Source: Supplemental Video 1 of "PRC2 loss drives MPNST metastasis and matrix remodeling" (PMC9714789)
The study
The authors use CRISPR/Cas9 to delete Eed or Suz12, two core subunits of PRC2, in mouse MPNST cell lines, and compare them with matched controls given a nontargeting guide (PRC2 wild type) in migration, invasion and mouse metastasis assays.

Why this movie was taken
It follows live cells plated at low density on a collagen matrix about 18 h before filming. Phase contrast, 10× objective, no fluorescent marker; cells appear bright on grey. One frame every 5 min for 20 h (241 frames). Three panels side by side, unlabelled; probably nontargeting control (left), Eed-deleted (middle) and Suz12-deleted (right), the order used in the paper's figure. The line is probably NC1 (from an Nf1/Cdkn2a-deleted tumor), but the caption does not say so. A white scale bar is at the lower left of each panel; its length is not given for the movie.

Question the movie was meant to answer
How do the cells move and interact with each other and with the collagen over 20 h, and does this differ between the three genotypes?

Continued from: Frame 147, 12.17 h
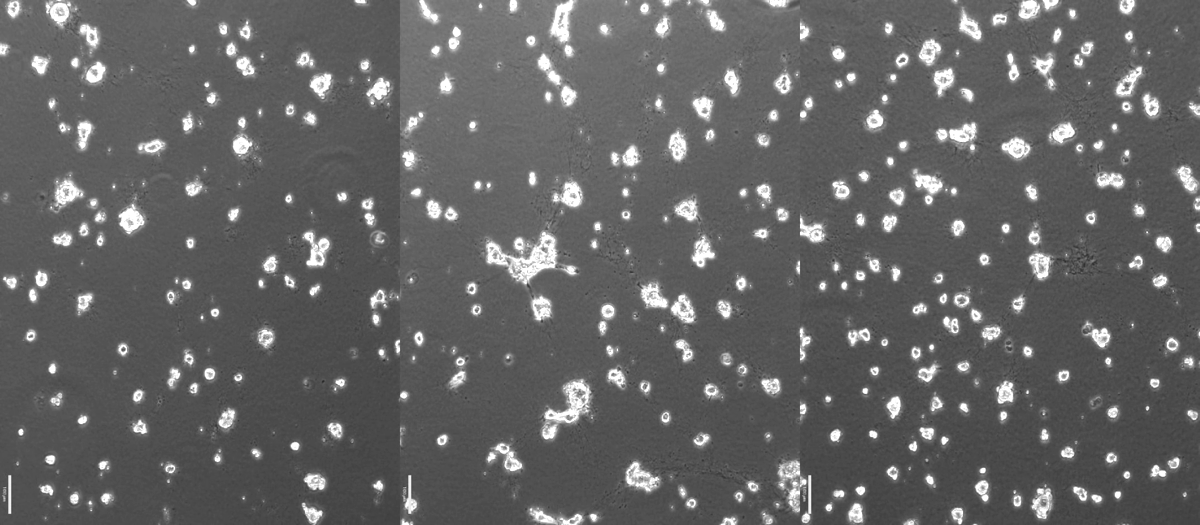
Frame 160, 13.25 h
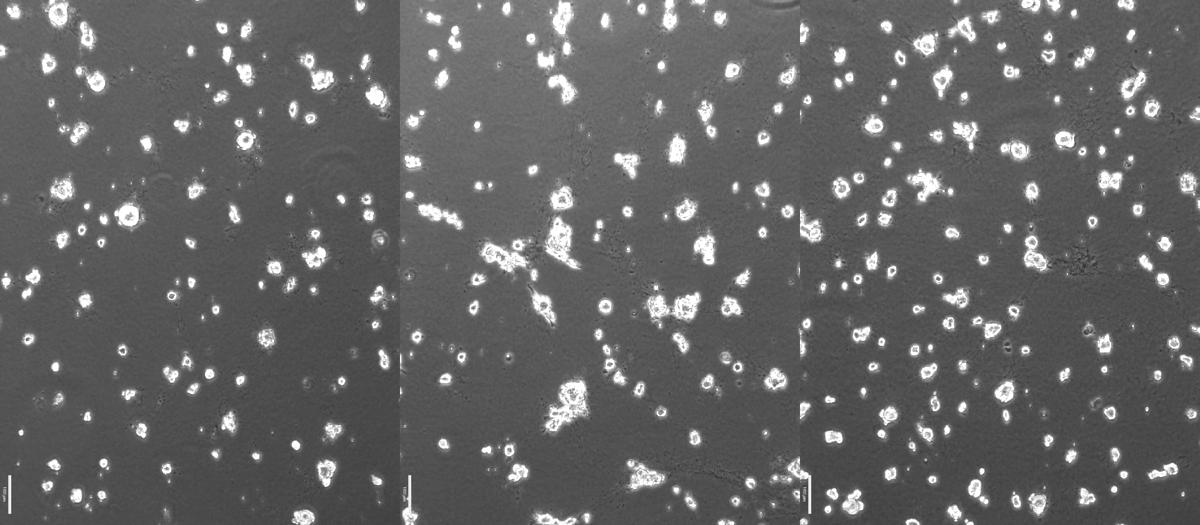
The presumed Eed-deleted merged mass has torn in two, and the newest join is the part that held. The bowed body stays continuous through 12.75 h, thinning to a strip near its upper lobe, then parts there by 12.83 h into a rod and a triangular mass. The rod consists of the cluster taken in last plus the lobe it had joined, so the break runs through the older mass. Anchored ends pulling outward probably overloaded the narrowest cell–cell contacts, and the tear moves members from one group to another. A small cell and a dark granular area are left in the gap. The cluster below lets go of the mass at about 12.6 h and stretches into a spindle still pointing at it along their dark line, so tension persists there.

The travelling group and spiky cluster come close enough to touch from about 12.7 h, but a gap is visible again by 13.08 h. The large cluster instead draws its arm in and consolidates with it.

In the presumed control, an angular cluster rounds up and the lumpy group gathers in. The presumed Suz12-deleted cluster shortens again beside its unmoving dark patch.

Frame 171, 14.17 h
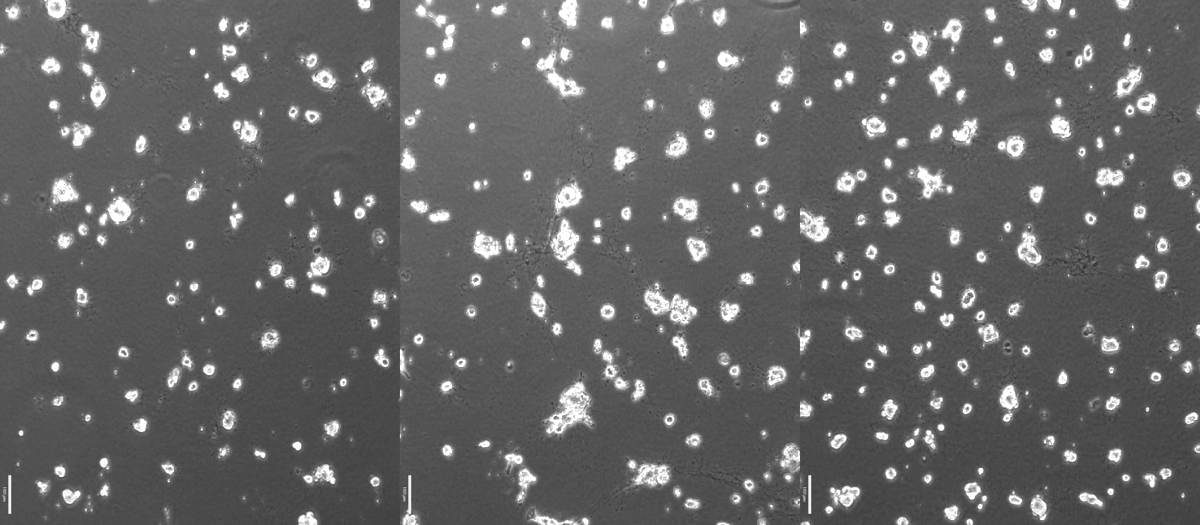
The presumed Eed-deleted cells are recoiling after the tear, and the break now looks lasting because each piece has drawn in. The rod shortens into a compact cluster by 14.17 h, exposing a granular patch with radiating dark strands where the bowed body lay. This is probably collagen pulled out of shape, plus cell remnants. The triangular mass also compacts, and its lower tip thins and all but separates. Its upper end closes on the cluster above from about 13.6 h and touches it briefly at 14.0–14.1 h, then a gap reopens with parallel dark lines still spanning it. The spindle below shortens and leaves a cell behind by about 13.8 h, so contraction sheds members as well as gathering them.

The travelling group and spiky cluster finally join broadly, forming one body by 14.00 h, but it is already pinched at the middle by 14.17 h. The large cluster stays joined to its lower neighbor while drawing up a pointed tip.

The presumed Suz12-deleted cluster takes in a small cell beside its unmoving patch. Some presumed control clusters turn angular or spiky, so protrusion remains shared.

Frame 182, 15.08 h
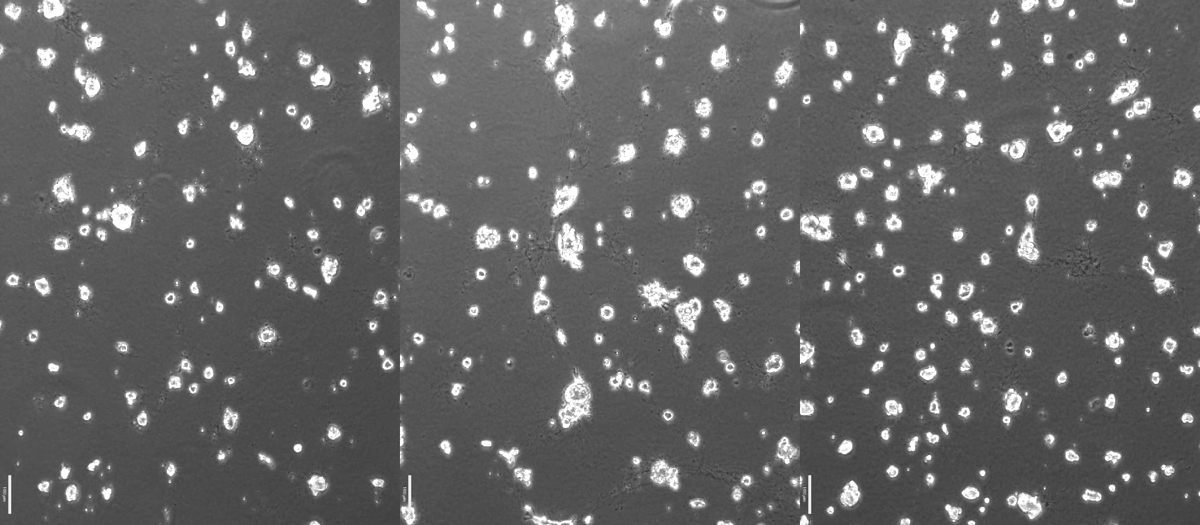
The presumed Eed-deleted travelling group and spiky cluster have parted again, so even a broad junction lasted under an hour. After the pinch they pull closer and share a wide contact at 14.50–14.75 h, then separate by 14.92 h with a small cell between them. That cell stays with the travelling group as an arm, which by 15.08 h points back across the gap. The spiky cluster meanwhile tapers toward a lower group, and a neighbor on its far side becomes a wedge. Contraction can bring groups together, but cell–cell adhesion probably fails when they are also pulled outward.

The triangular mass loses and then regains its lower tip, apparently taking it in by 15.08 h. The large cluster and its lower neighbor draw their spread base inward, so cohesion holds there.

Beside its unmoving patch, the presumed Suz12-deleted cluster tapers from about 14.75 h toward a small cell, which shifts closer: the mutual approach seen without Eed. A lumpy presumed control group also consolidates into one tapered body, so contractile gathering remains shared.

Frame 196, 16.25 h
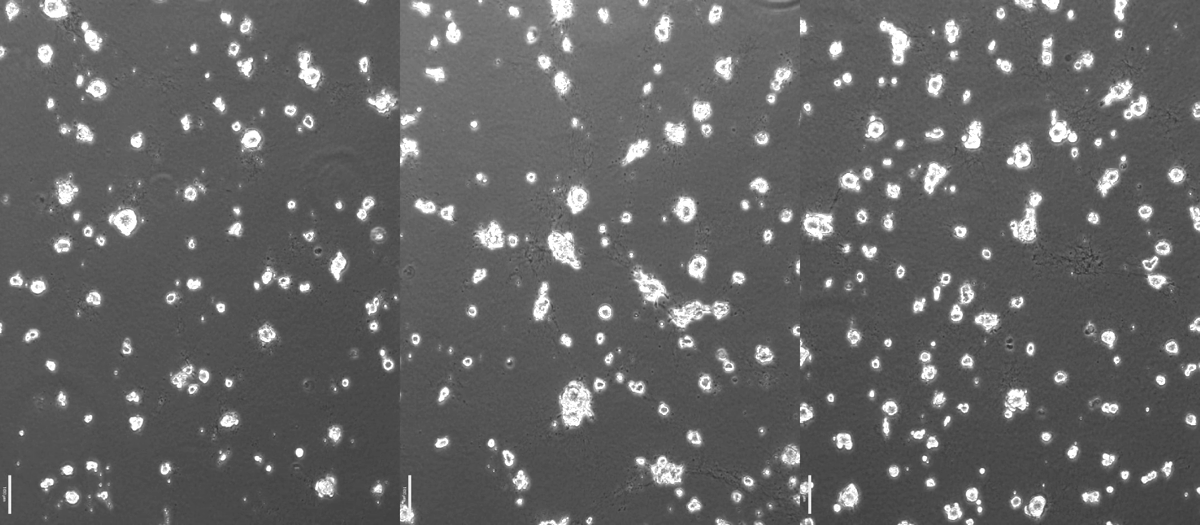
The presumed Eed-deleted groups are swapping one partner for another, probably because tension on one side pulls them off weaker contacts elsewhere. The spiky cluster separates from the lower group by about 15.7 h and compacts. It then stretches sideways to the wedge-shaped neighbor, and a narrow bridge joins them by 16.08–16.25 h.

The travelling group meanwhile turns around. It tapers away from the spiky cluster and heads back along its own trail toward the triangular mass, cutting their gap from about 180 to 140 µm. Collagen that it aligned on the way out would offer an easy route back. The mass briefly meets the tapered cluster above it (about 15.5–15.8 h), loses it as that cluster rounds up, and by 16.25 h tapers toward the travelling group. Mutual pointing along a used path fits lasting collagen alignment, though no contact has formed. The large cluster withdraws its pointed tip and rounds up with its neighbor incorporated, so that union is outlasting the others.

The presumed Suz12-deleted cluster meets its small cell by about 15.5 h and keeps it on a tapered stalk. Several presumed control cells gather too, with little long-range stretching.

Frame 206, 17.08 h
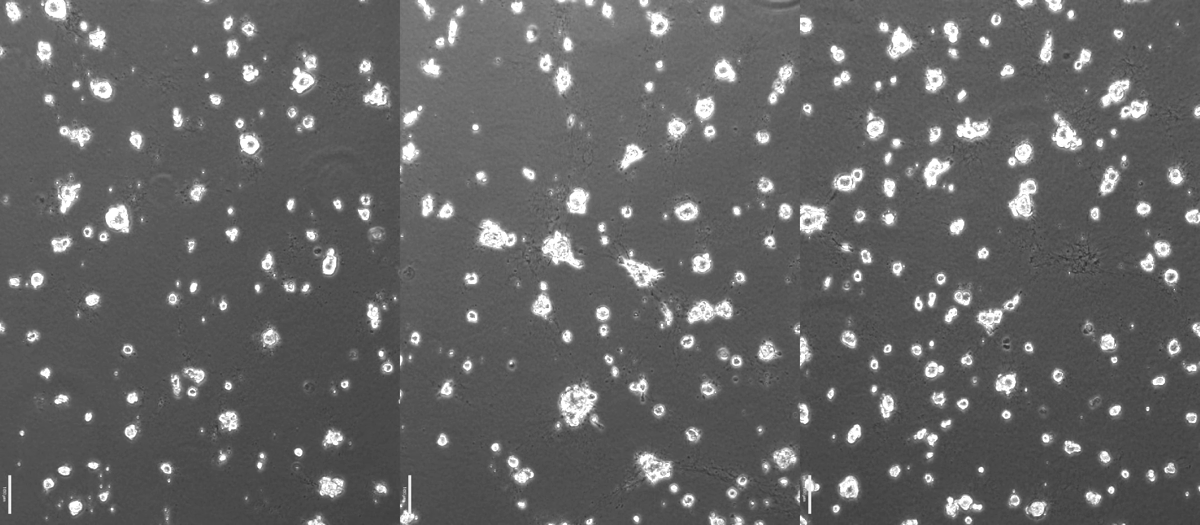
The presumed Eed-deleted travelling group is retracing its own trail toward the triangular mass, with tension probably polarizing it. By 17.08 h it is a wedge with its tapered tip facing the mass and spikes fanning from its broad rear, which suggests the front is pulling while the rear is still anchored. The mass spreads and keeps a corner pointed back. Their gap falls from about 140 to 110 µm, so alignment still exceeds contact.

The spiky cluster loses its new bridge to the wedge-shaped neighbor by about 16.5 h, then regains it and joins more broadly at 17.0–17.1 h. On its near side it sheds a spiky fragment, probably a cell, which is clear of the body by about 16.9 h. Pulling toward one partner thus seems to cost it members on the other side. Near the bottom, the cluster draws away from its dark strands, which persist without it, again favoring altered collagen.

The presumed Suz12-deleted cluster shortens toward its small cell and away from the fixed patch, so its stalk works as a tow line. Elsewhere there, a cell elongates from about 16.7 h toward a cornered cluster, nearly reaching it. Presumed control cells mostly shift locally.

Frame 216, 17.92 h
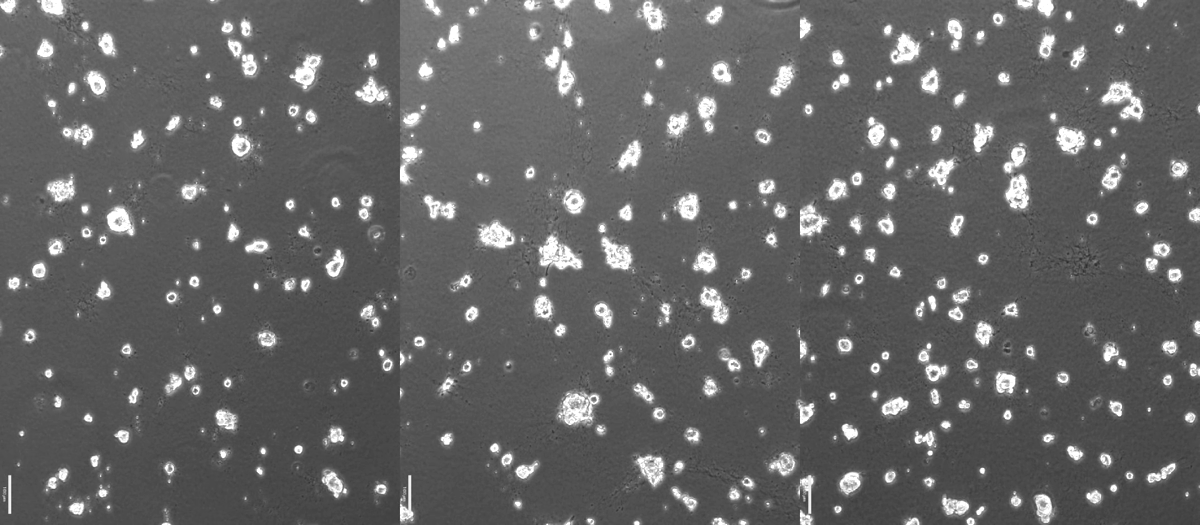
The presumed Eed-deleted travelling group now completes a pull-and-release step toward the triangular mass. Its fanned rear draws in by 17.25–17.5 h and its body moves forward along its old trail, leaving dark streaks where the rear had gripped. This supports a pulling front and anchored rear, with adhesion release probably allowing the body to advance. By 17.92 h it has come back about 160 µm in three hours, almost to the place it set out from at about 8.4 h. The mass broadens and keeps its corner aimed at the group; their gap narrows to about 60 µm but remains open. The group's tapered tip also reaches toward a small cell to one side.

The spiky cluster and its wedge-shaped neighbor stay joined, but their body arches, then swings into two lobes with a narrow waist, so cohesion is under strain there. Near the bottom, the cluster stretches back along its dark strands by 17.5 h, then recoils by 17.67 h, apparently leaving a small cell behind.

In the presumed Suz12-deleted population, the cornered cluster compacts without taking in the approaching cell, which shortens. Presumed control cells mostly shift locally, though one lower cluster elongates.

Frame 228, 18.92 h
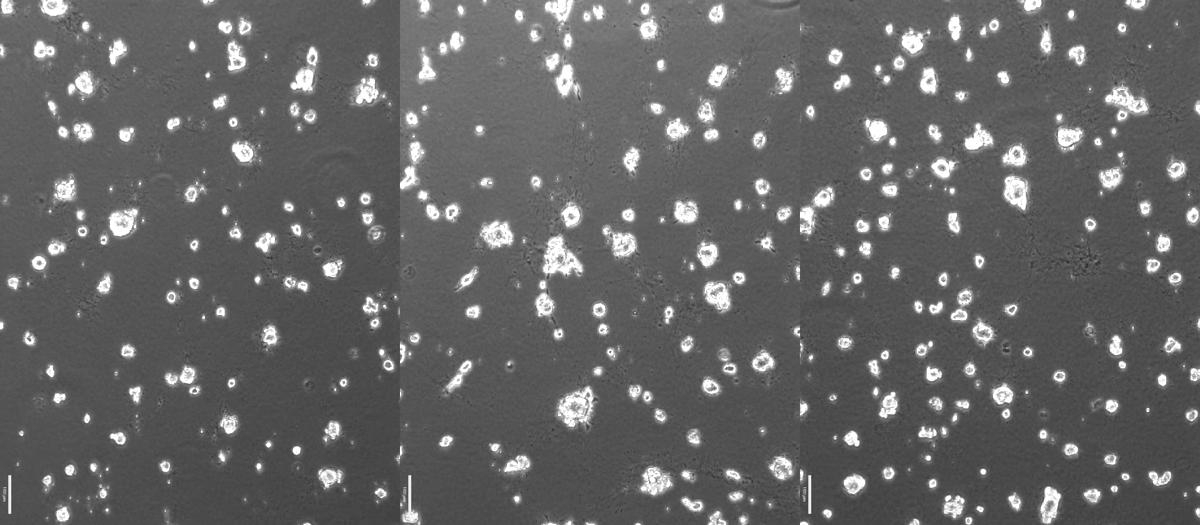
The presumed Eed-deleted travelling group's return stalls, so mutual pointing with the triangular mass again ends without contact. The group comes within about 57 µm of the mass at 18.25 h, then rounds up and pulls slightly back, widening the gap to about 85 µm by 18.92 h. The mass still points a corner toward it at 18.58–18.75 h, then turns lobed. Front adhesions probably released before the two could meet.

The two-lobed union of the spiky cluster and its neighbor holds: its waist fills from about 18.6 h and it compacts by 18.92 h, as cohesion under contraction would produce. The large cluster takes in a small cell by 18.25 h, then regrows spikes. Near the bottom, two small cells beside the dark strands stretch along them and draw closer by 18.92 h, supporting guidance there. Two separate cell groups near the left side also become spindles, so elongation does not need a large cluster.

The presumed Suz12-deleted patch stays fixed, and a bottom cluster stretches. A presumed control group also draws out a tapered top, while its lower cluster compacts.

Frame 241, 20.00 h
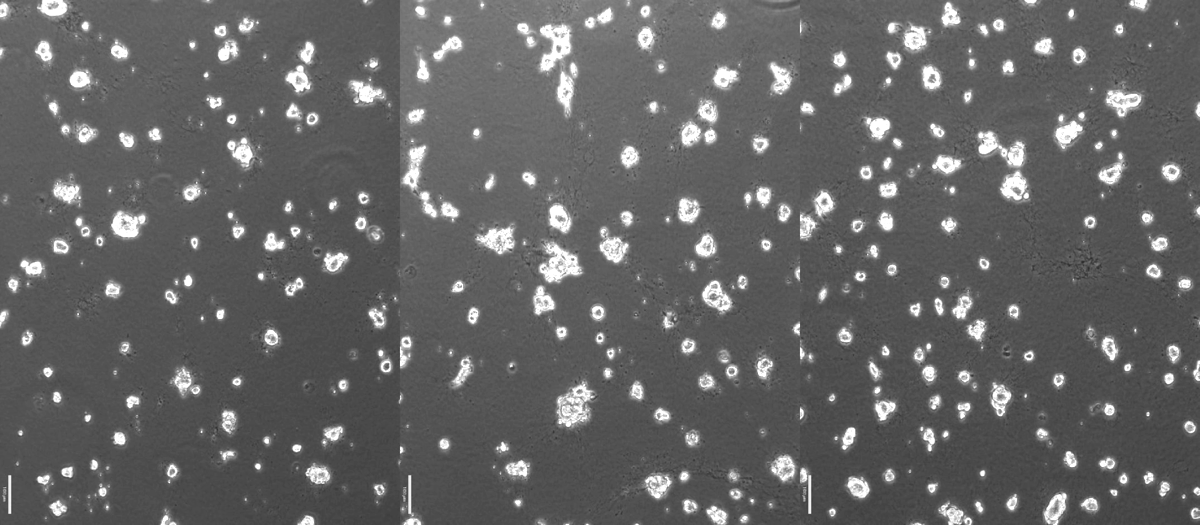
The presumed Eed-deleted cells end the movie still pulling and regrouping, with no stable arrangement reached. The gap between the travelling group and the triangular mass narrows again to about 65 µm by 20.00 h without closing. Below the mass, a dark strand that tied it to a small cell and cluster gives way by 19.5 h. Higher up, a compact group draws out into a spindle from about 19.7 h along a long vertical dark line, probably aligned collagen. One left-side spindle shortens to a compact cell by 19.5 h, and the mass comes into near contact with the cluster above it. The two-lobed union still holds.

Presumed Suz12-deleted clusters also gather: a teardrop-shaped one shortens up to its neighbor, and a third closes in beside them. In the presumed control, small cells join into one spiky cluster, and a tapered cell rounds up beside a granular patch. Similar patches lie beside several other control clusters, so matrix disturbance or cell remnants are not mutant-specific. Long-range stretching and partner exchange remain clearest without Eed, but one field each at unequal density cannot establish a genotype effect.

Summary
Nerve sheath tumor cells on collagen gather by gripping, contracting and releasing. Clusters probably pull through integrins and actomyosin, strain the collagen, and then move or stretch along the resulting lines. Cells in all three populations started mostly as compact singles and small clusters, and all regrouped over 20 h. In the presumed Eed-deleted field, an arc formed by 0.3 h, parted, touched again at about 3.3 h and tore by 3.83 h. One cell followed a dark line into a cluster by 4.1 h, and clusters bridged gaps from 5 h. Two stacked clusters merged by 7.2 h and took in a neighbor by 12.17 h. This body tore by 12.83 h through its older part, so the neighbor left with some of its cells. A travelling group moved about 160 µm out along one path by about 12 h, joined a spiky cluster at 14.00 h, parted by 14.92 h, and then retraced its own trail to its starting place by about 18 h. A few unions lasted, including the large cluster with its lower neighbor. Cohesion therefore competed with outward pulling, and regrouping continued to 20.00 h.

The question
The movie partly answers it. It shows well how the cells interact: they bridge, contract, merge, split and leave disturbed matrix or remnants behind. The genotype difference is suggestive. Separate cells and groups fell in number by about a third in the presumed Eed-deleted field (about 107 to 72) and by 25–36% in the Suz12-deleted field (about 139 to 98), but only by 2–14% in the control (about 94 to 87). In the Suz12-deleted field, total cell area also fell, so some of that drop may be cells lost or leaving. Elongated groups were commonest without Eed (about 5 per frame), then without Suz12 (4) and in the control (1.5). Overall displacement over an hour was similar in all three, so the difference lies more in stretching and gathering than in speed. PRC2 loss in NF1-deficient human Schwann cells raises adhesion and matrix-receptor genes, including integrins (PMC11606644), which could contribute, though nothing here reports them. Single fields, unequal density, inferred panel identities and overlapping clusters limit the comparison.

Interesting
1. Tension paths seem to outlast the links that made them. An Eed-deleted group went out along one path and came back along it (8.4–18 h), which could mean that collagen stores a mechanical memory. In other work, collagen bundles pulled between breast cancer cells persisted after traction was blocked (PMC5635002). Moderately sure; thin processes are an alternative. Image collagen by reflection or second-harmonic microscopy with membrane-labelled cells, then cut the lines or inhibit myosin.

2. Clusters leave granular patches when they retract. One beside a Suz12-deleted cluster stayed fixed from 10.8 to 20.00 h, and several control clusters had smaller ones. These could be plastically deformed or digested collagen, or shed membrane. Sure that the patch persists, unsure what it is. Test with labelled collagen, membrane dye, protease inhibitors and cell removal.

3. Mergers often reverse, and the 12.83 h tear moved cells from one group to another. Single cells also left clusters: one flat Suz12-deleted cell let go at 4.3 h and rejoined by 5.58 h. Cell–cell adhesion may be weak relative to traction, which could help cells detach from a tumor. Fairly sure of reversal, speculative about cause. Track mixed-color cells, measure traction and perturb cadherins or integrins across replicate, density-matched fields.

